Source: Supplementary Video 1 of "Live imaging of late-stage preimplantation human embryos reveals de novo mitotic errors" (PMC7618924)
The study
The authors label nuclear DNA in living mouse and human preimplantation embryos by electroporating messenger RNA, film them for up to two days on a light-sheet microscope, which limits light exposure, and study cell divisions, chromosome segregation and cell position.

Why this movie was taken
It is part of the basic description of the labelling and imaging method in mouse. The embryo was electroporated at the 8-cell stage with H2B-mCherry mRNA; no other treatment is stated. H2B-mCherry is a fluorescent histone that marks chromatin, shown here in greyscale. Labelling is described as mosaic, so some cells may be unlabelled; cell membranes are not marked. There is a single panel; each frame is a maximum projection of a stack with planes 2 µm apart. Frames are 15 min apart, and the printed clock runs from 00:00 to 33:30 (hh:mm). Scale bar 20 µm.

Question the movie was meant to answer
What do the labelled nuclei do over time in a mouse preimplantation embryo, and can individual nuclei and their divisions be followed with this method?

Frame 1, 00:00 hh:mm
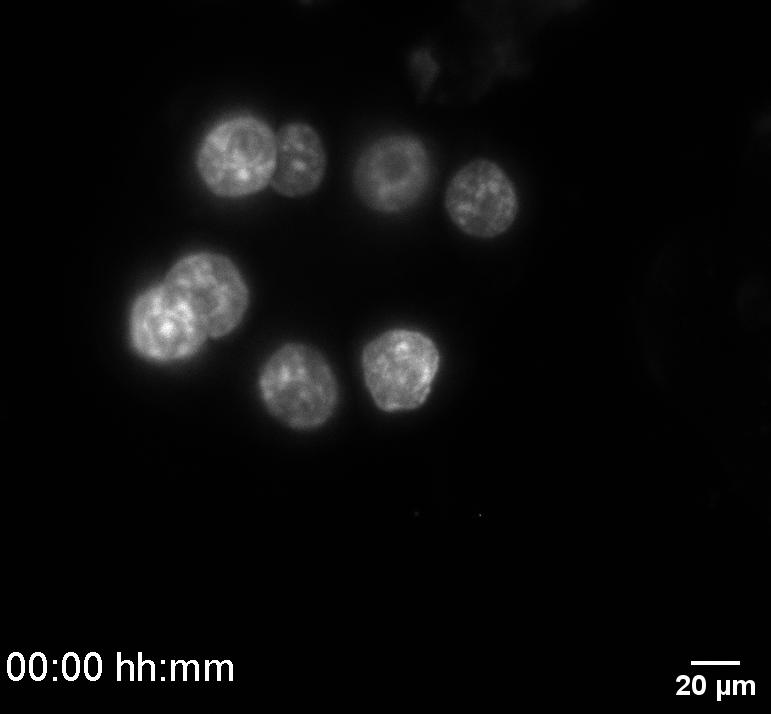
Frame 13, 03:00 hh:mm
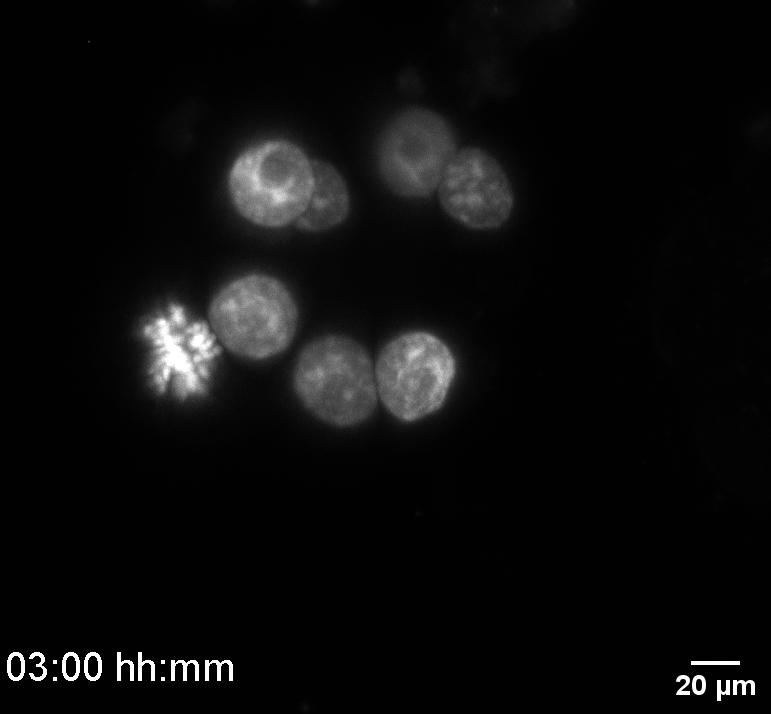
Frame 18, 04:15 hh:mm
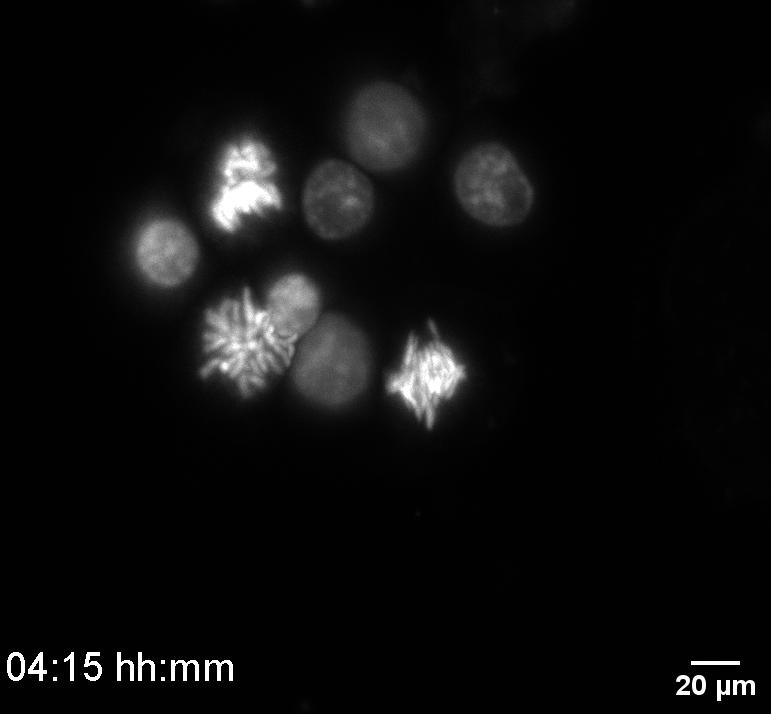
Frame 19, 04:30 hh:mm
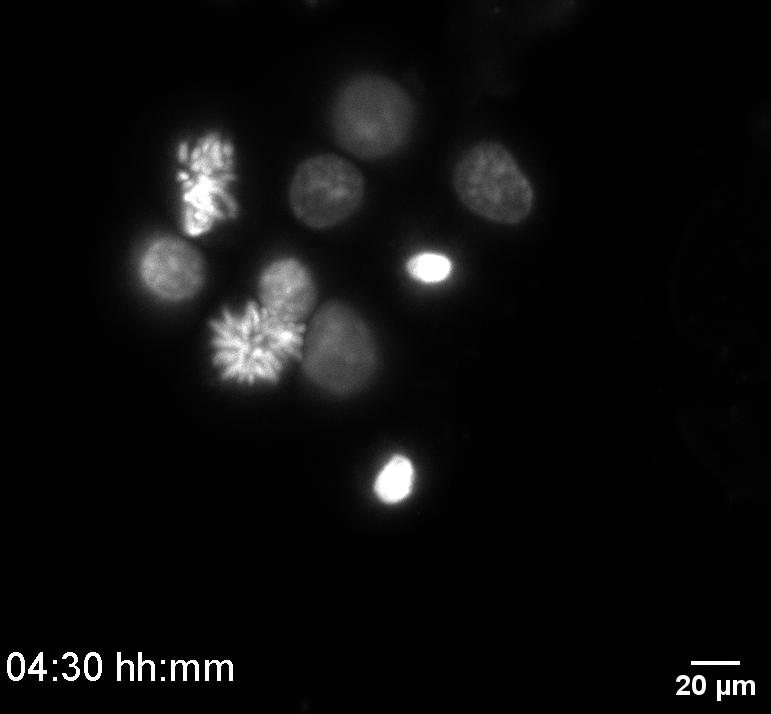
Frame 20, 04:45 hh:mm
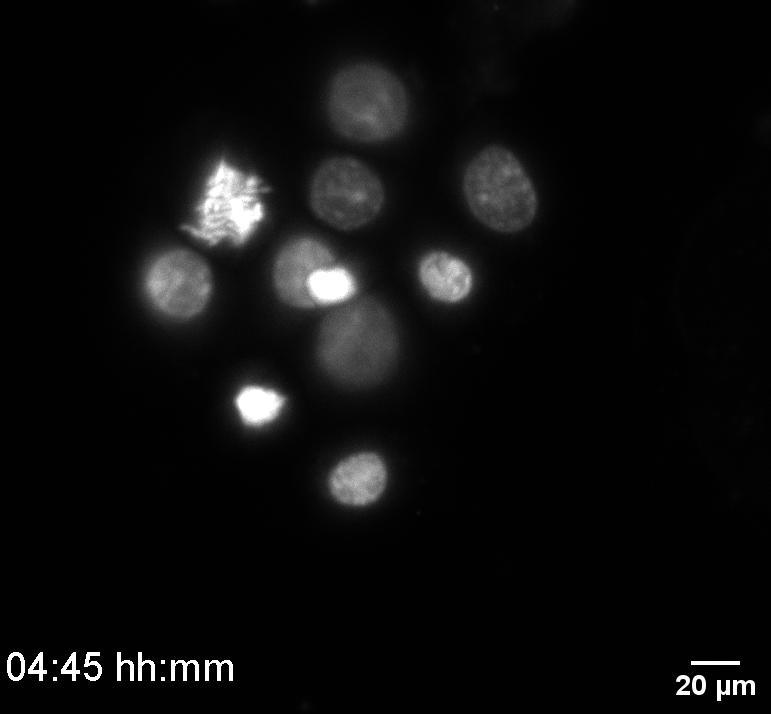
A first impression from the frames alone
Starting H2B-mCherry brightness sorts the early-dividing from the late-dividing blastomeres. Seen: at 00:00 four nuclei look clearly brighter (the large ring nucleus, the overlapping bright pair, and one lower nucleus). Followed forward, these same four divide between 03:15 and 05:00. The four dimmer nuclei are the ones still undivided at 05:45, and they divide between 09:30 and 14:00. The notes attributed brightness to mRNA uptake and depth and did not connect it to timing. Established: H2B enters chromatin largely during DNA replication, and a G2 nucleus holds twice the DNA. Inference: brightness may read out how far each cell had progressed through S/G2 when the mRNA was translated. Alternatively, the two groups may be two 2-cell-derived lineages or cells with different translation, or electroporation may have delayed the dim cells. With eight cells in one embryo, chance and depth remain possible.

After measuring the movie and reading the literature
Brighter-labelled embryo cells happened to divide earlier
In one eight-cell mouse embryo the four nuclei that started with the brighter histone label all divided 4.5 to 11 hours before the four dimmer ones; the two dim nuclei that could be measured did not catch up before dividing, so brightness here is probably a label dose set before filming and not a live gauge of the cell cycle, but the cause is untested.

The claim needs three tests that could not be run: depth-corrected sums from original stacks, other 8-cell embryos, and filming from before electroporation. A fourth, whether bright-lineage cells carry half the label at their next mitosis, came out mixed (below).

What is seen: eight of eight starting nuclei were followed in this one embryo. The four brighter divide at 03:15-05:00 and the four dimmer at 09:30, about 10:45, 14:00 and 14:00. Mean brightness at the first frame is 100-124 against 65-81. So the observation holds. The fourth dim nucleus, L2, is only modestly dimmer, overlap inflates two bright nuclei, and the split was chosen after looking (rank correlation -0.83, P 0.009).

The first reader suggested that brightness reports progress through DNA replication. As a live readout this fits poorly. A late nucleus must replicate before it divides, so it should climb towards the bright level. In the two of four late nuclei that stay isolated, L1 goes from 331 to 365 and L4 from 300 to 350-385 over 8-10 h, while isolated bright nuclei stand at 606-735. At mitosis, four of four bright cells give at least 594-880 (clipped), against 313-482 in well-centred frames of L1 and L4; L2 and L3 cannot be measured. One E2 daughter stays flat for ten hours. The halving of E2, from 640 to about 330 plus 309, shows that a twofold change is detectable.

Measurements against this reading: every pre-mitotic trace rises a little, L4 by up to 28%. Of two second-round mitotic figures, one fits half a bright mother (376-404), but the other reads 460-660, varying 40% within 45 min. The measurements are therefore rough, and slow loss of label could hide some incorporation.

What is inferred: the label was mostly a dose acquired before filming and shared at division. Why the larger dose sits in earlier-dividing cells is untested. Uptake may have differed by chance, position or clone. Or the mRNA pulse may have met replication only in older cells; or late cells may have divided after uptake, becoming both dimmer and younger. The paper gives a 2 h recovery, but nothing before time zero is shown.

None of five other movies can test this. The source text read links no brightness to timing; its figures were unavailable and one reporting-summary page was viewed. The nearest opened paper, PMC9174281, reports asynchronous divisions with the same label but not this match. The result is mainly a caution: in this movie, brightness of electroporated H2B-mCherry should not be read as DNA content.

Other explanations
(Probabilities in 1 are for what brightness measures; those in 2-5 are for why dose and timing agree.)
1. Live DNA-content readout. For: brighter nuclei are nearer mitosis. Against: no doubling in 3 of 3 long traces; stage-matched difference in 2 of 2 measurable late cells. 10%.
2. Chance or position/clone-linked uptake plus ordinary asynchrony. For: one embryo, post hoc split, asynchrony is known. Against: perfect 4/4 split (1 in 70). 45%.
3. Frozen record: the mRNA was translated while only E cells were in S phase. For: flat later traces. Against: 2 h recovery stated (not specifically for this embryo) makes an exhausted supply at time zero less expected. Untested. 25%.
4. Intervening division: L cells took up mRNA before their last division and halved it, so are dimmer and younger. For: ratio near two for L1 and L4. Against: L2 is only modestly dim; the legend says 8-cell stage; a larger cell may take up more; no earlier frames. Untested. 25%.
5. Label or pulse toxicity. Against: brighter cells divide first, the wrong sign if harm scales with dose. 5%.
6. Depth or focus as sole cause of dimness. Against: L3 and L4 show sharp texture yet are dim, ranks persist as nuclei move. For: no z data. Under 5%.

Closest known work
Nearest: PMC9174281 (opened). H2B-mCherry mRNA in mouse embryos, per-blastomere durations of the 4-8 and 8-16 divisions; large variation predicts abortion. Same: asynchronous 8-16 divisions with the same label. Differs: injected into the zygote; the passages read do not compare brightness with timing. Left as new: only the brightness-timing match in one electroporated embryo, with no established cause.
PMC12685296 (opened): 8-cell blastomeres polarise asynchronously; not label dose or division order.
PMC11574361 (opened): H2B-miRFP720 embryos tracked from the 8-cell stage, asynchronous cycles, nuclear growth; stably expressed label, no brightness-timing link in passages read.
PMC3424252 (opened at one passage): electroporation of DNA/morpholinos into embryos; nothing on dose versus timing found.
Abstracts only: PMC6123973 (DNA dye as live DNA-content readout); PMC2377270 and PMC2408727 (GFP dilution in bacteria; H2B-GFP pulse-chase in blood stem cells); PMC6254250 (cell-cycle-dependent electroporation of T. cruzi).

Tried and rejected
Template tracks drifted for L2, L3 and mitotic cells; automatic masks merged touching nuclei (areas above about 8000 px) and those values were dropped. L1/L4 daughter traces were used only for the first frames before sharp size jumps; the L1 daughter value was already rising (196, 231, 268) as its mask grew. Ring-subtracted mitotic sums for L2 and L3 (14-190) are invalid because neighbours fill the ring. Bright mitoses are clipped, so lower bounds only. Human videos rejected as replicates: saturation, mosaic labelling, wrong stage. Three searches for cell-cycle-dependent uptake or expression of electroporated mRNA found no match in embryos.

